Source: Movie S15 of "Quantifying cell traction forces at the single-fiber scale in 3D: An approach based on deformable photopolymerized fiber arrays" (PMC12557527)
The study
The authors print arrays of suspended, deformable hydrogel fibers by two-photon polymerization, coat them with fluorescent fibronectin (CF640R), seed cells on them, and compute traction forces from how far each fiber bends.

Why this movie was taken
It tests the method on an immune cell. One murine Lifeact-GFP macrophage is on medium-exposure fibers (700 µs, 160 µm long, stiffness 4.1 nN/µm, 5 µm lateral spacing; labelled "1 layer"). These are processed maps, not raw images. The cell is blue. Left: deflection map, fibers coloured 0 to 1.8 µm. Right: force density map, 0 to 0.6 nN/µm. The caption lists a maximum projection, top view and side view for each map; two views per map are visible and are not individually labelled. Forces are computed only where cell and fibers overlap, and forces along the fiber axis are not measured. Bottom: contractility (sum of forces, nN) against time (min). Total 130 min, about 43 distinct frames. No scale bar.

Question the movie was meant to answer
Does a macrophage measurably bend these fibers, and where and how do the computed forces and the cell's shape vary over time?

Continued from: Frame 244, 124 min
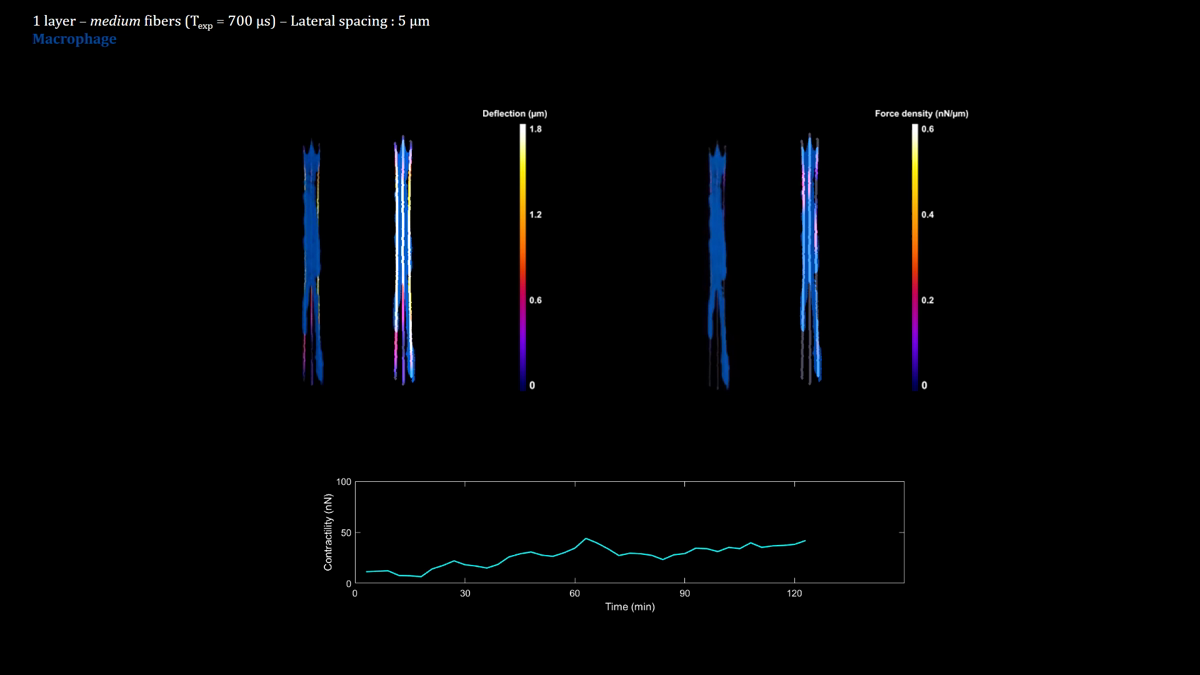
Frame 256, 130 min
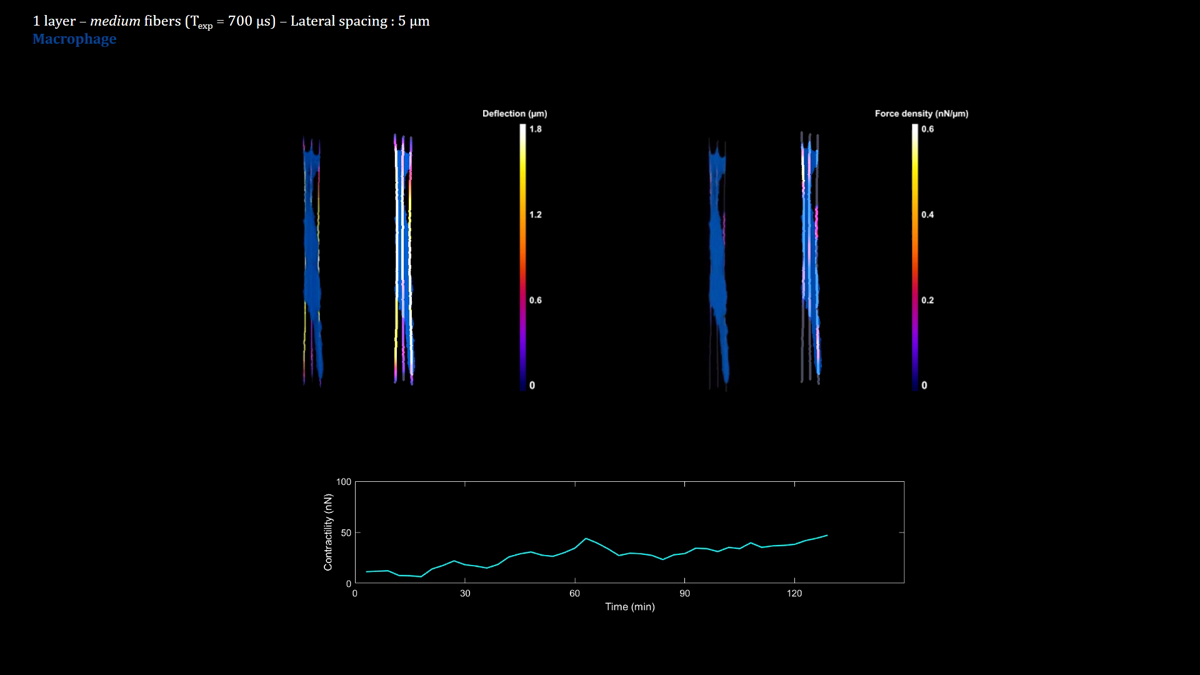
The macrophage drops one of its two protrusions and consolidates around the other, carrying its bulk farther forward. The shorter process gains about 5 µm by 127 min, with roughly 0.2–0.3 nN/µm near its tip, then withdraws some 25 µm in 3 min. Its adhesions probably failed under tension. Meanwhile the body's leading lobe closes the gap to the long process and extends about 20 µm along the middle fiber, perhaps taking up the returning cytoplasm. The widest part of the cell now lies past mid-length, and the part behind it thins and leaves a long stretch of the long process's fiber, but the rear edge keeps its grip.

Contractility rises from 42 to 47 nN, the highest yet, although total contact shrinks. Stronger pulling near the rear and along the long process therefore looks likelier than added contact. The abandoned fiber bends more beyond the cell, but its deflection peaks some 20 µm or more past the last contact instead of fading from it, so drift or tracking error is at least as likely as a continued pull. A side-fiber flare of about 0.5 nN/µm at 127 min fades where overlap is marginal, so it is weaker evidence.

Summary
A macrophage grips suspended fibers, probably through integrins bound to fibronectin, and its actomyosin pulls bend them like springs. This cell used the fibers as tracks: long protrusions went first, and its bulk followed only late. It first shortened (0–19 min), then captured an outer fiber (by 22 min) and extended along it to about 155 µm total length (74 min), with a pulling pause at 53–62 min. That process lost grip after 79 min and withdrew about 70 µm by 87 min. A second process then ran to the end of the opposite outer fiber by about 112 min. The first side regrew and retracted again by 130 min. From about 115 min the widest part of the body moved forward along the surviving process, while the rear edge slipped only about 12 µm in the last 50 min. Contractility dropped from about 12 to 7 nN, peaked at 44 nN (63 min), fell to 24 nN (84 min) and reached 47 nN at the end. Local force sites appeared and vanished within minutes, as expected if adhesions turn over rapidly, but adhesions were not imaged.

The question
Largely yes for bending, less so for exact forces. The clearest evidence comes at 87–96 min, when the newly gripped fiber's deflection is highest near the cell, about 1 µm or more, and fades beyond it. At 37 and 130 min it instead peaks well beyond the cell on one fiber, and the still untouched fiber at 0–19 min shows about 0.4–0.8 µm, so there is a baseline or tracking error of that order. Forces concentrate in short patches near cell ends and under the body, often 0.2–0.6 nN/µm, and shift as the cell elongates, retracts and changes fibers. Over the whole movie contractility rises with spread area, but step by step the two are unrelated: at similar area it was 44 nN at 63 min and 24 nN at 84 min. The trace behaves like an average over about three maps, so it hides brief losses of grip such as that at 87 min. Axial pulls are unmeasured, and one cell without a relaxed reference cannot establish typical macrophage behaviour.

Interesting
1. Force and extension are only loosely coupled. Contractility peaked near the end of a pause (63 min) and fell during rapid extension (72 min), yet rose during the second extension (87–96 min). Pulls may turn along the fiber, or myosin may be regulated separately from protrusion. Moderate confidence; image myosin and actin, inhibit myosin, and measure axial strain.

2. Protrusions look exploratory, and the body's bulk follows late. One retracted after nearly reaching the fiber's end, and two coexisted at 124 min before one was withdrawn. Dendritic cells choosing between paths retract all but one protrusion, using local microtubule loss to trigger RhoA-driven contraction (PMC7265309); the same may happen here. Moderate confidence for exploration, low for this mechanism; image microtubules and the nucleus, depolymerise microtubules, or vary the fibronectin on each fiber.

3. Contractility rose about fourfold while spread area roughly doubled, so added contact explains only part. The middle fiber's far, cell-free stretch shows no upward drift, which argues against a general drift. The cell may reinforce adhesion or contractility. The rise is not universal: in the companion movies one macrophage on stiff fibers rose similarly, while two on soft fibers changed little or rose early and partly declined. Low confidence in the mechanism; repeat with more cells per stiffness and detach the cell afterward for a zero-force reference.

